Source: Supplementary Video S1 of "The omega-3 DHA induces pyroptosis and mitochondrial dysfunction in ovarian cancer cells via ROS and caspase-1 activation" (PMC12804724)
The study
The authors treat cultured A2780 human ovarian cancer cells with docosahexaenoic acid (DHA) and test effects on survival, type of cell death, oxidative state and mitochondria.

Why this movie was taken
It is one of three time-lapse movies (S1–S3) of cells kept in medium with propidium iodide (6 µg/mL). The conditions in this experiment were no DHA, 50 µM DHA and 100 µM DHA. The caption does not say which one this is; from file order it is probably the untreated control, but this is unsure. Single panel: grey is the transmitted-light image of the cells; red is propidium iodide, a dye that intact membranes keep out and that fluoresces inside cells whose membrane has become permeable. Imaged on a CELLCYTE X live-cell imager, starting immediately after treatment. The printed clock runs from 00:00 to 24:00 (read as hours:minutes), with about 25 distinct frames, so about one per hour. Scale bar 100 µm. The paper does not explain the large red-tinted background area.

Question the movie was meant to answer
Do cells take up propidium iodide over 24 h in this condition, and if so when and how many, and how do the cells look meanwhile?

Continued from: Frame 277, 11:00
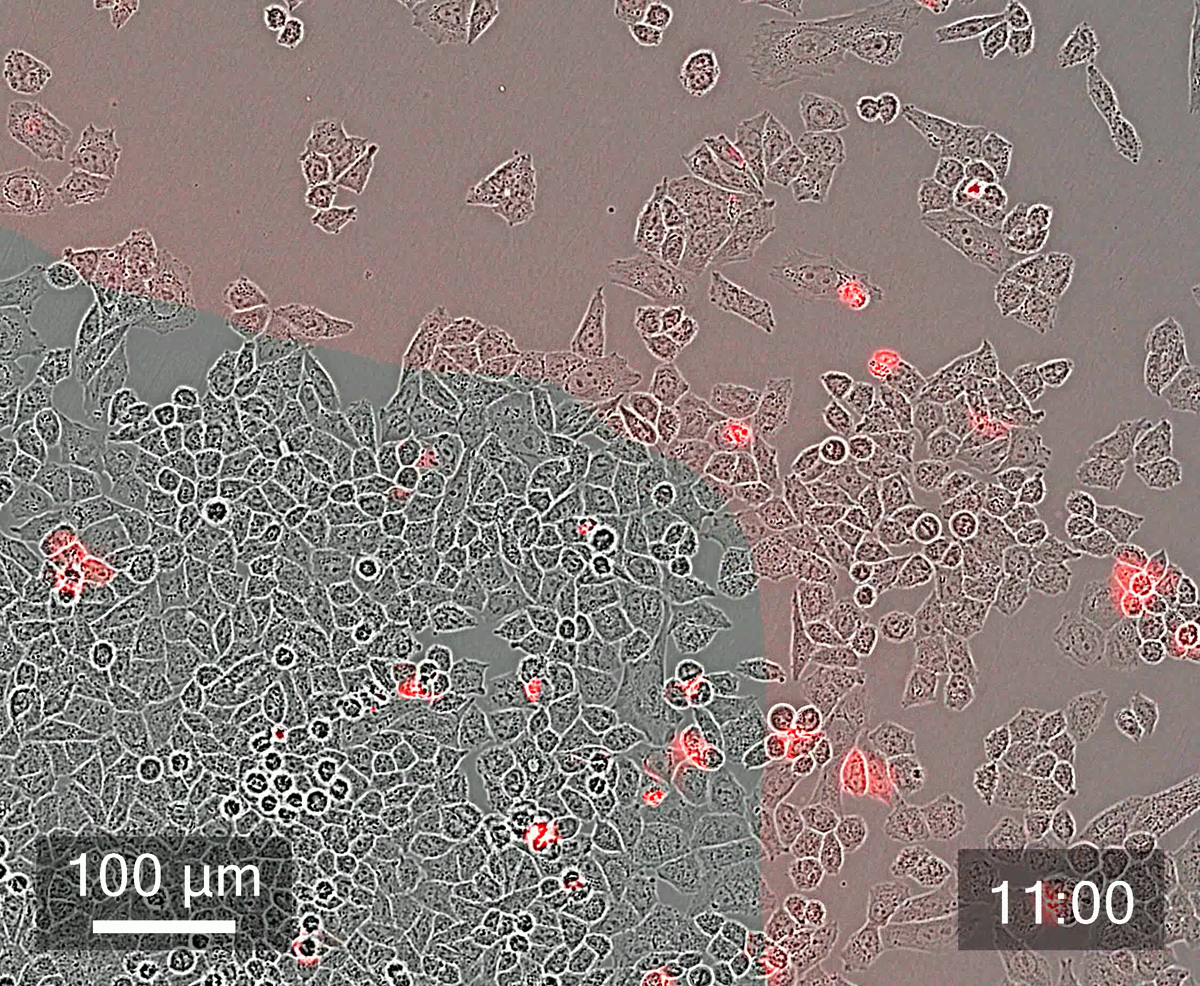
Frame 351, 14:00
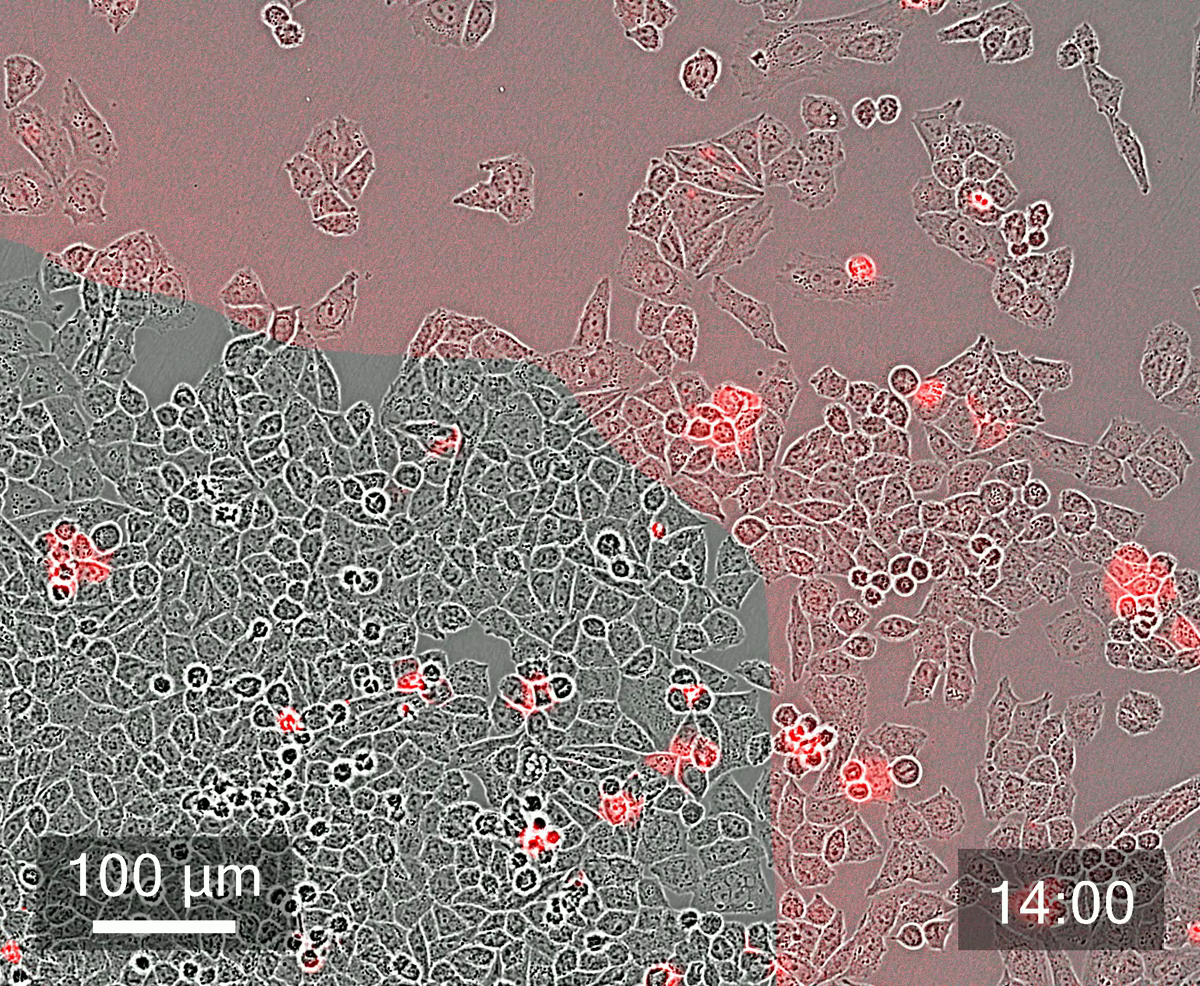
The culture still divides faster than it loses cells, and some apparent new dye uptake probably comes from dead material lying over living cells. Just outside the sheet, a teardrop-shaped cell stays spread under a diffuse propidium iodide haze for two hours, then gives way to two small touching round cells by 14:00. That looks like division, which a ruptured cell could not complete, though two dying cells could look similar; renewed spreading would decide. At the sheet's upper margin, the cell that stained at 11:00 breaks into stained patches by 12:00, and the signal then broadens over neighbouring small round cells, so spilled dead material is the likeliest source and new rupture there remains uncertain.

Clearer divisions occur elsewhere. The top cell of the isolated spindle group becomes two round cells by 12:00, and several dye-free round pairs form a row in the outer colony.

Deep in the sheet, a faintly labelled speck brightens steadily, probably a condensed cell becoming permeable. Lower in the sheet, a spread cell with one clear vacuole at 11:00 holds a whole cluster of them from 12:00 to 14:00. It keeps its outline and excludes dye, so this is vacuolation inside a living cell rather than blebbing; swollen endocytic or digestive compartments are a guess. Dark, lobed, dye-free bodies elsewhere in the sheet may be dying cells.

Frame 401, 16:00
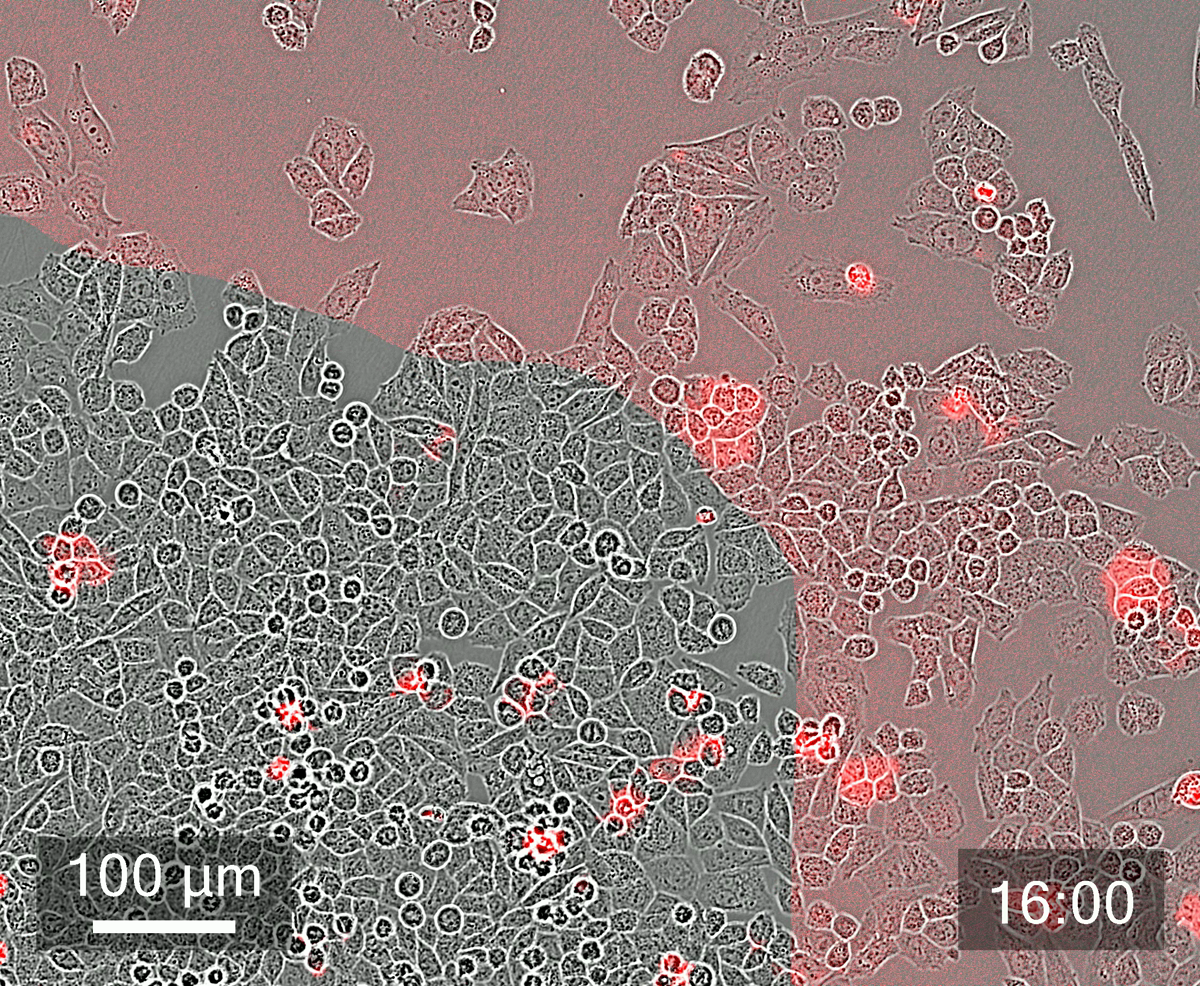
The culture keeps proliferating, and two clusters that looked like possible new ruptures now read mostly as living cells beneath dead material. Just outside the sheet, the small round pair under the propidium iodide haze flattens into angular cells by 15:00 and forms part of a tight polygonal group by 16:00. That renewed spreading supports division over death. At the sheet's upper margin, the small round cells under dye likewise become broad polygons with sharp shared borders, as re-adhering daughters would.

At the field's upper edge, a spread cell is a dye-free sphere by 15:00 and a touching pair by 16:00. A round cell beside the sheet's narrowing gap now shows a metaphase-like bar.

Membrane failure stays sparse. A second dye-positive body appears deep in the sheet, where round cells and debris are shifting, and another at the field's side edge; each could be rupture or drift. The vacuolated cell low in the sheet stays spread and dye-free while its many vacuoles give way to two larger ones, probably by fusion, so it is not on the way to rupture over these hours.

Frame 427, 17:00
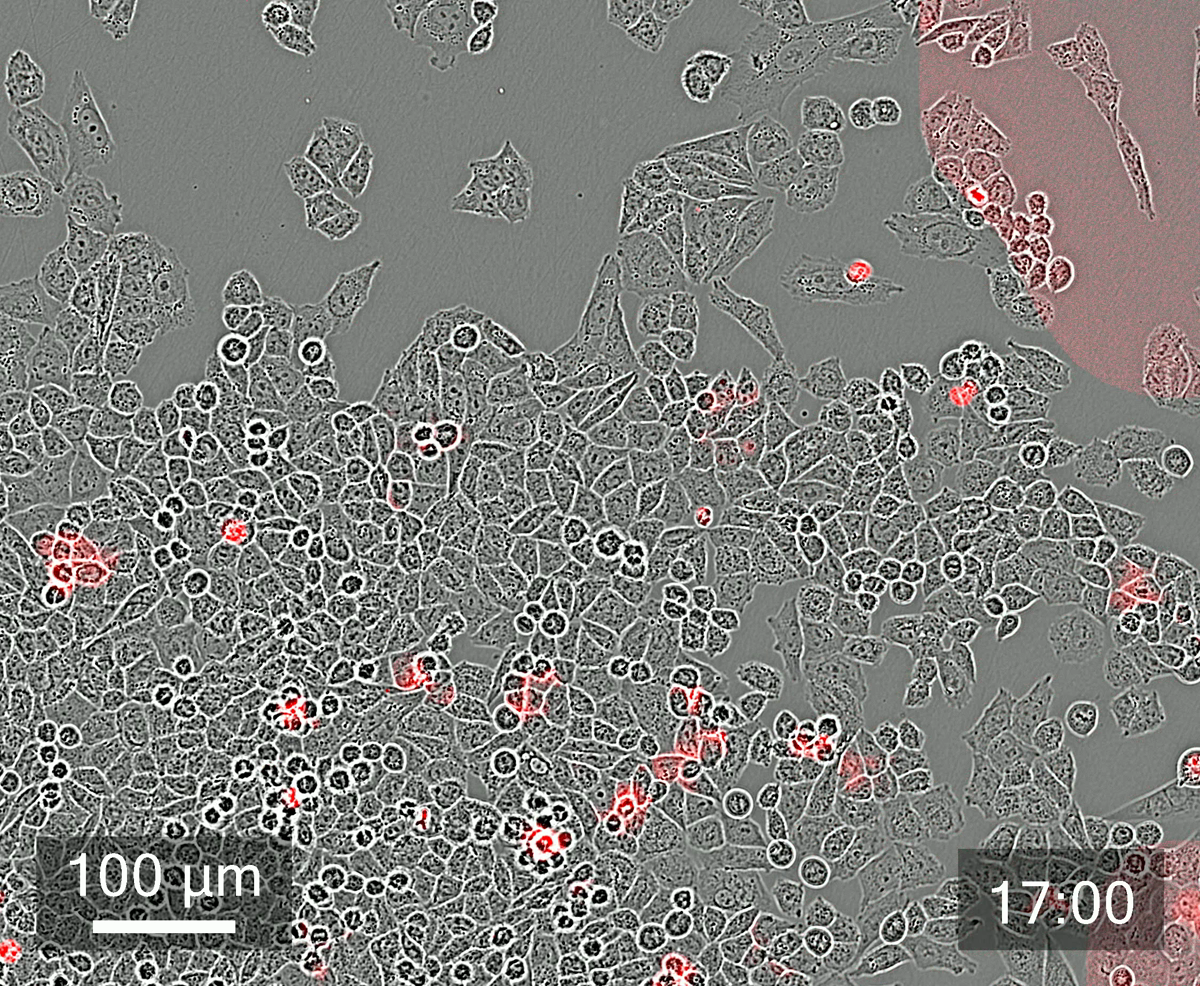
The culture keeps proliferating, and membrane failure still strikes single condensed cells. The round cell with the metaphase-like bar beside the narrowing gap has probably divided, since small, compact cells now take its place and enlarge its group. At the field's upper edge, one cell of the touching pair lengthens, but both stay compact and joined, so the daughters have not yet spread. An isolated polygonal cell beyond the sheet and another in an outer colony pull into dye-free spheres, probably entering mitosis.

Deep in the sheet, propidium iodide brightly marks a place where a dark, lobed body lay dye-free an hour earlier. This is probably another shrunken cell becoming permeable, although a drifting dead cell could look similar.

The dye haze shrinks over the upper-margin cluster and two others, exposing intact polygonal borders and interiors largely free of dye. Its fading coincides with the tint's retreat, which may exaggerate the loss, but these cells have evidently not ruptured as a group.

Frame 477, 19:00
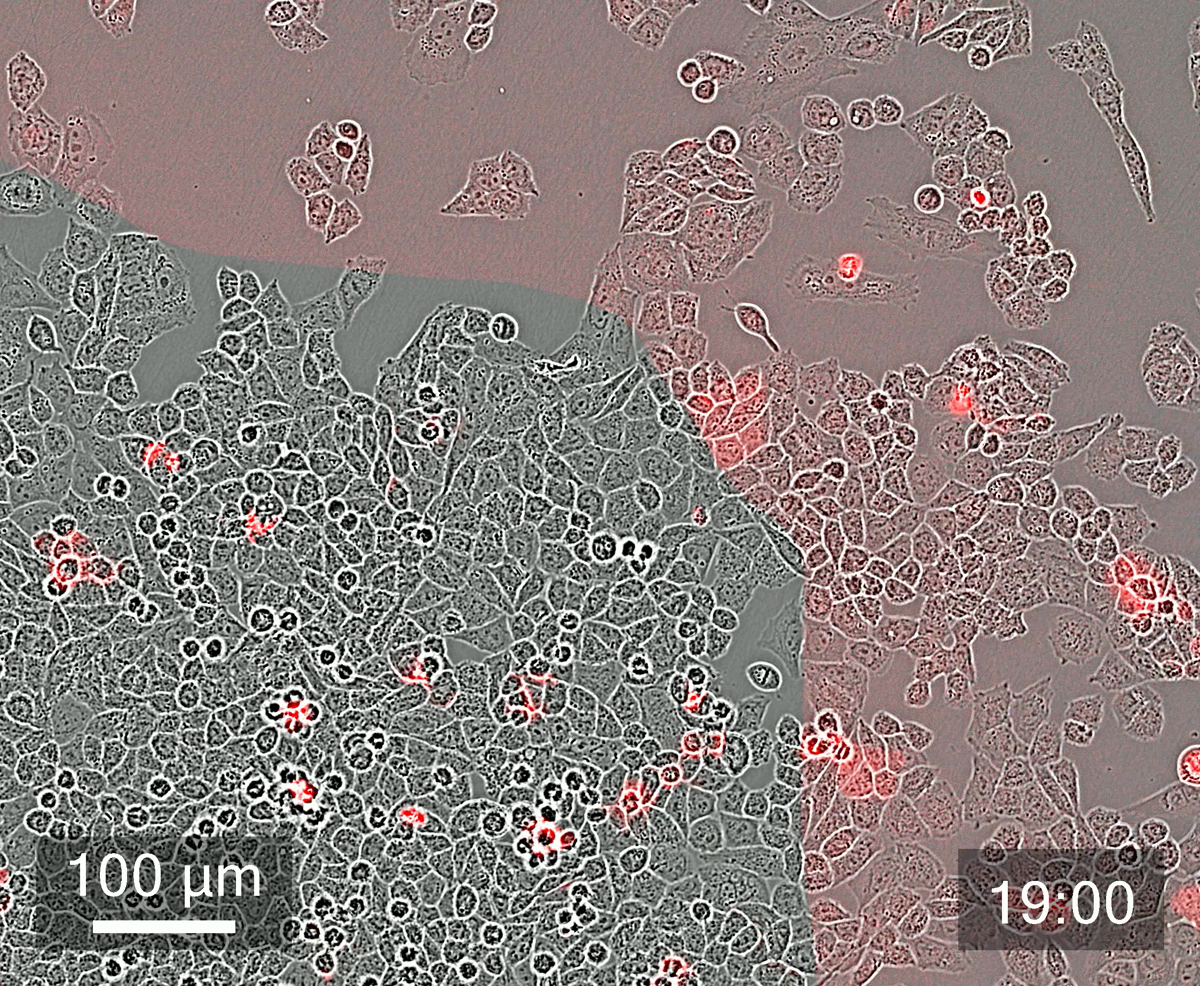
The culture is still dividing, and neither the whole sheet nor any large group of cells has lost its membrane barrier. In the outer colony the sphere seen at 17:00 has become small paired cells, supporting mitosis. A cell in an isolated group rounds by 18:00 and forms a compact pair by 19:00. A cell in the sheet's narrowing gap shows a metaphase-like bar. A spindle cell just outside the sheet pulls into a dye-free teardrop on thin retraction tails, probably rounding for mitosis.

A new propidium iodide body appears within the sheet by 18:00 and persists, by rupture or by a dead cell settling there. Another deep in the sheet enlarges. Near the upper margin, a cell that is blistered at 17:00 collapses by 18:00 to a dark, shrunken body with a beaded tail, and is still without bright dye at 19:00, so collapse can precede permeability by at least an hour.

The haze over the upper-margin cells returns with the tint and stops at its edge while their polygonal borders stay intact, so its strength largely reflects imaging rather than uptake.

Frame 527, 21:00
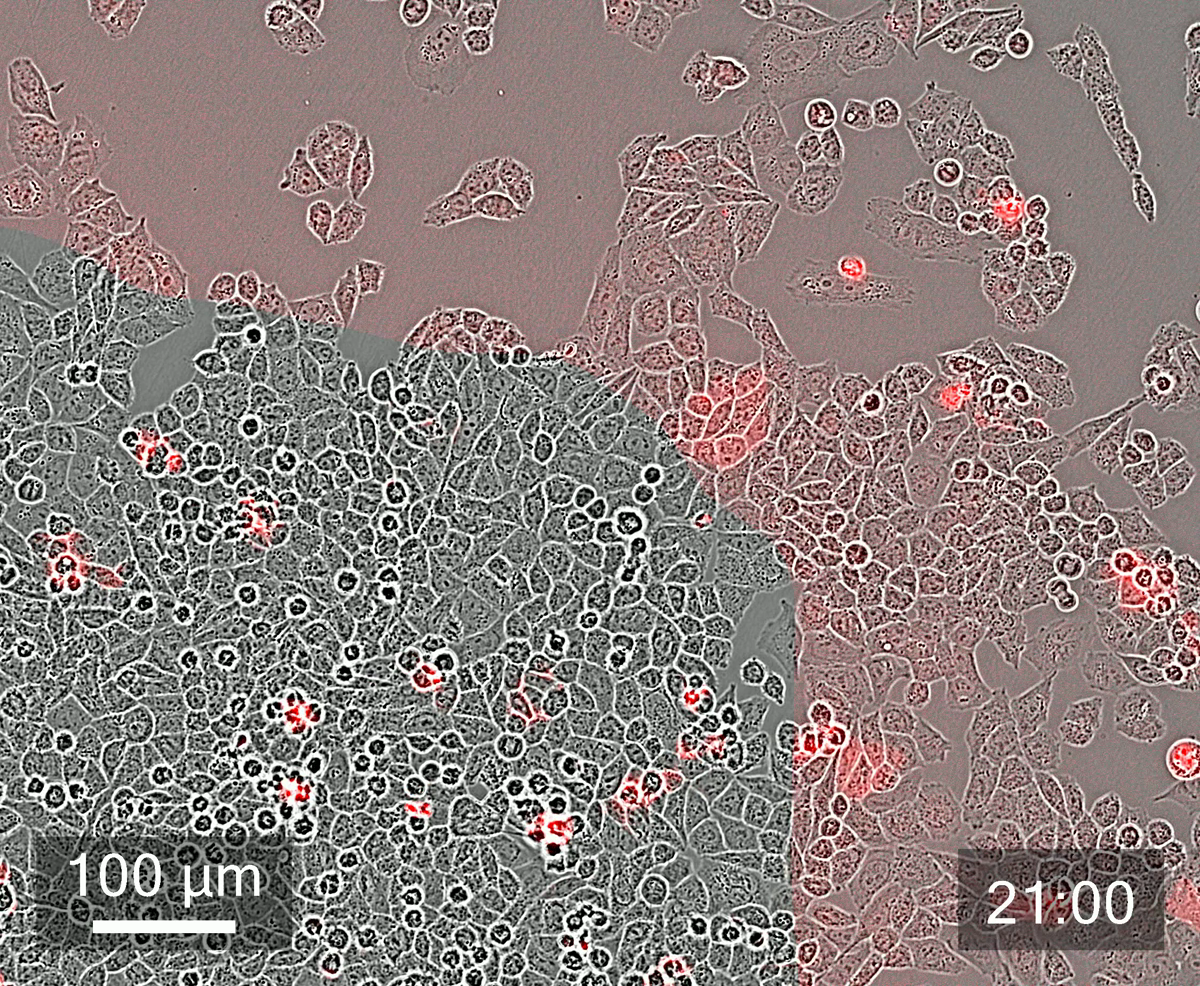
The culture keeps dividing and closing its remaining space, with no wave of membrane rupture. The metaphase-like cell in the sheet's narrowing gap becomes two small round daughters. At the upper margin another barred sphere gives way to compact cells by 20:00, which join an arc of angular cells by 21:00. The lowest cell of the isolated spindle column divides into two beads by 20:00, and the daughters then stretch along the old axis. The teardrop cell also divides: at 20:00 two short cells meet at a narrow waist in its place, and by 21:00 they have spread end to end along its former axis, so its rounding was mitotic. Deeper in the sheet, spreading cells cover a bare patch over the two hours.

Dead cells mostly stay put or rearrange. A large round cell at the field's side edge shows propidium iodide throughout, consistent with complete permeability, though it was partly cropped before. In the outer colony, a compact signal becomes diffuse and spreads over neighbours, probably as a dead cell breaks up. The collapsed body near the upper margin still lacks bright dye, three hours after it shrank. Round cells gathered around one dye-bright core deep in the sheet remain largely dye-free, so death there is not visibly spreading.

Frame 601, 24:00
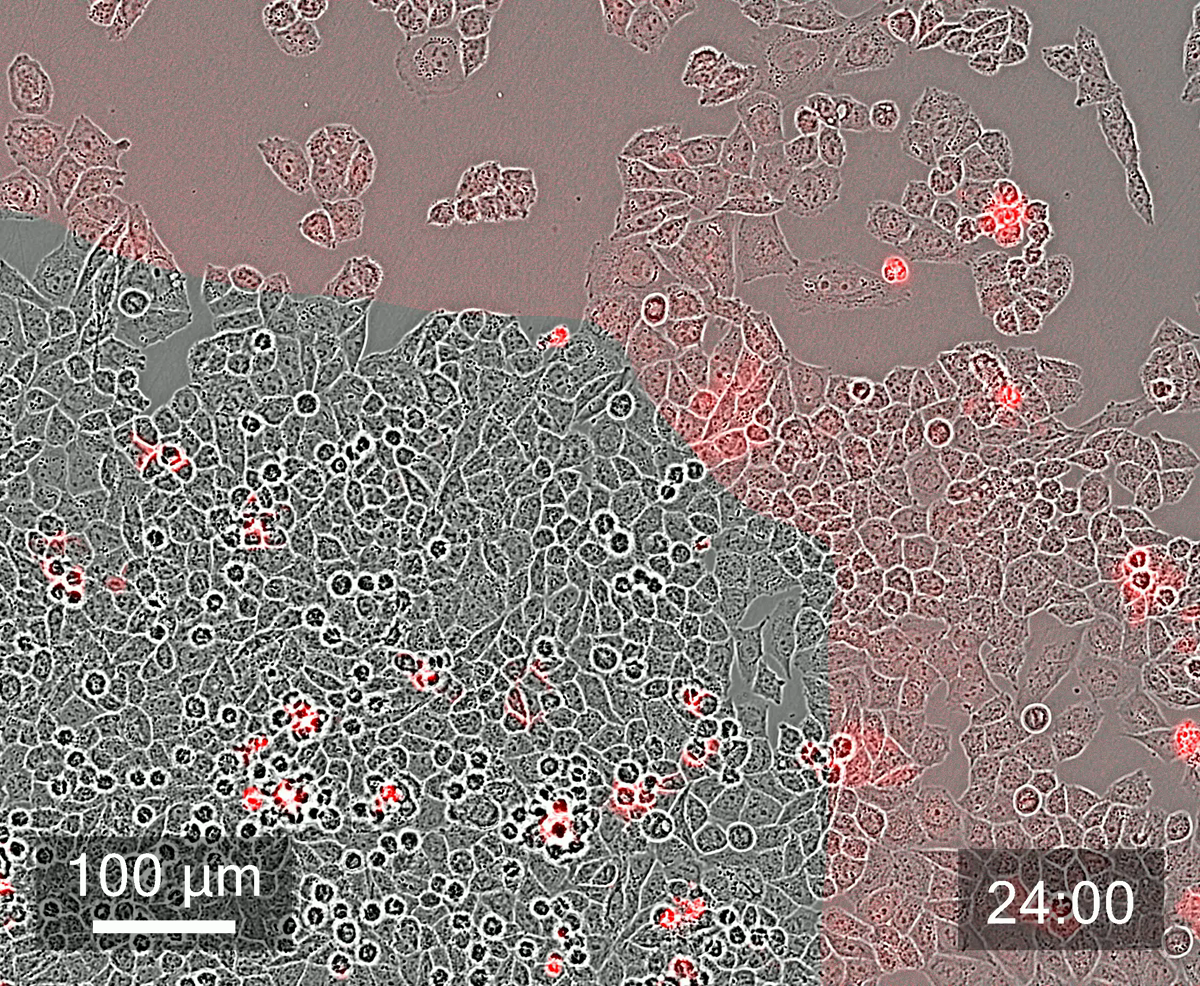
The culture ends the day still dividing and spreading, with membrane rupture rare and scattered, while dye-free round cells pile up on the crowded sheet. The two daughters born in the sheet's gap flatten and push out angular edges by 23:00, so they completed division and re-adhered, and an isolated cluster gains several compact cells. Some dye-free spheres, one with a metaphase-like bar, are probably entering mitosis. Round cells are now about five times as numerous as at the start, however, and many stay round in place from hour to hour, so they are probably crowded-out or loosely attached cells rather than all mitotic.

At the sheet's upper margin, the shrunken body that collapsed by 18:00 lacks bright dye through 23:00 and stains strongly by 24:00, so about five to six hours separated collapse from membrane failure. In the outer colony the diffuse dye signal keeps broadening, by new rupture or spilled material. Low in the sheet, a large stained body appears abruptly at 23:00, then breaks into patches among round cells, by drift or rupture. The dead cell over the outlying flat cell slides to its edge, leaving that cell intact.

Dye-positive sites rise from about twenty to a little over thirty in 24 hours while living cells multiply. This fits the untreated baseline, but cannot by itself confirm the condition.

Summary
A2780 cells keep propidium iodide out with an intact plasma membrane while they crawl, round up, divide and re-adhere. At 00:00 the culture is a nearly continuous sheet beside scattered groups, with about twenty dye-positive cells or fragments, probably dead before imaging. Divisions appear from 01:00 and continue all day: cells become dye-free spheres, some with a metaphase-like bar, then form paired daughters that flatten. Bare plastic falls from about 32% to 14% of the field as the sheet closes its gaps and outlying colonies enlarge.

Membrane failure stays scattered. Single cells blister or shrink first and stain later: one in a sparse group from 01:00 to 04:00, one near the sheet's edge by 03:00, one from 08:00 to 11:00, and one that collapsed by 18:00 and stained at 24:00. This suits apoptosis with late rupture but does not prove it. Dead material drifts and breaks up. Haze over living cells nearly vanishes at 17:00 and returns at 19:00 with the tint, always over intact polygons. Meanwhile dye-free round cells accumulate on the crowded sheet.

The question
Some cells take up propidium iodide, but few, singly and without a wave. About twenty sites at 00:00 become a little over thirty by 24:00, while living cells multiply. Convincing new uptake appears by 03:00 (two cells), 05:00, 08:00, 11:00 and 24:00, and probably at 17:00. Most cells remain spread or keep dividing. The broad tint covers bare plastic and cuts through cells, so it is not uptake.

The movie answers clearly that mass rupture is absent, but only partly when and how many cells fail, because hourly sampling, drift and clumping confuse counts. The companion movies support reading it as the untreated control. Counted the same way, S2 goes from 6 to about 65 sites in 24 h, with many cells rounding and no loss of bare area, and S3 goes from about 9 to about 250, with most cells rounded and stained. The caption still does not name the condition.

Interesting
Dye-free round cells gather around dye-bright cores deep in the sheet, most clearly from 11:00 to 24:00, and round cells overall increase about fivefold. Many stay round in place for hours, which argues against all being mitotic. Sticky DNA from dead cells may trap crowded-out cells, or detached cells may collect there. The association is fairly sure, the cause a guess. DNase treatment, mitotic and caspase markers, and replating would test it.

A collapsed cell can stay without bright dye for at least five hours, as one did from 18:00 to 23:00, whereas the blistered cell of 01:00 began staining within about an hour or two. Propidium iodide therefore probably undercounts early death by a variable delay. The delays are fairly sure; the death route is unknown. Annexin V and a caspase-3/7 reporter, imaged every few minutes with and without caspase inhibitor, would separate apoptosis from other routes.

A giant flat cell at the field's upper edge remains spread throughout, with no division seen, while its neighbours multiply. It could be polyploid or senescent; this is tentative, since neighbours later overlap it. DNA content, EdU incorporation and senescence-associated β-galactosidase would distinguish these.

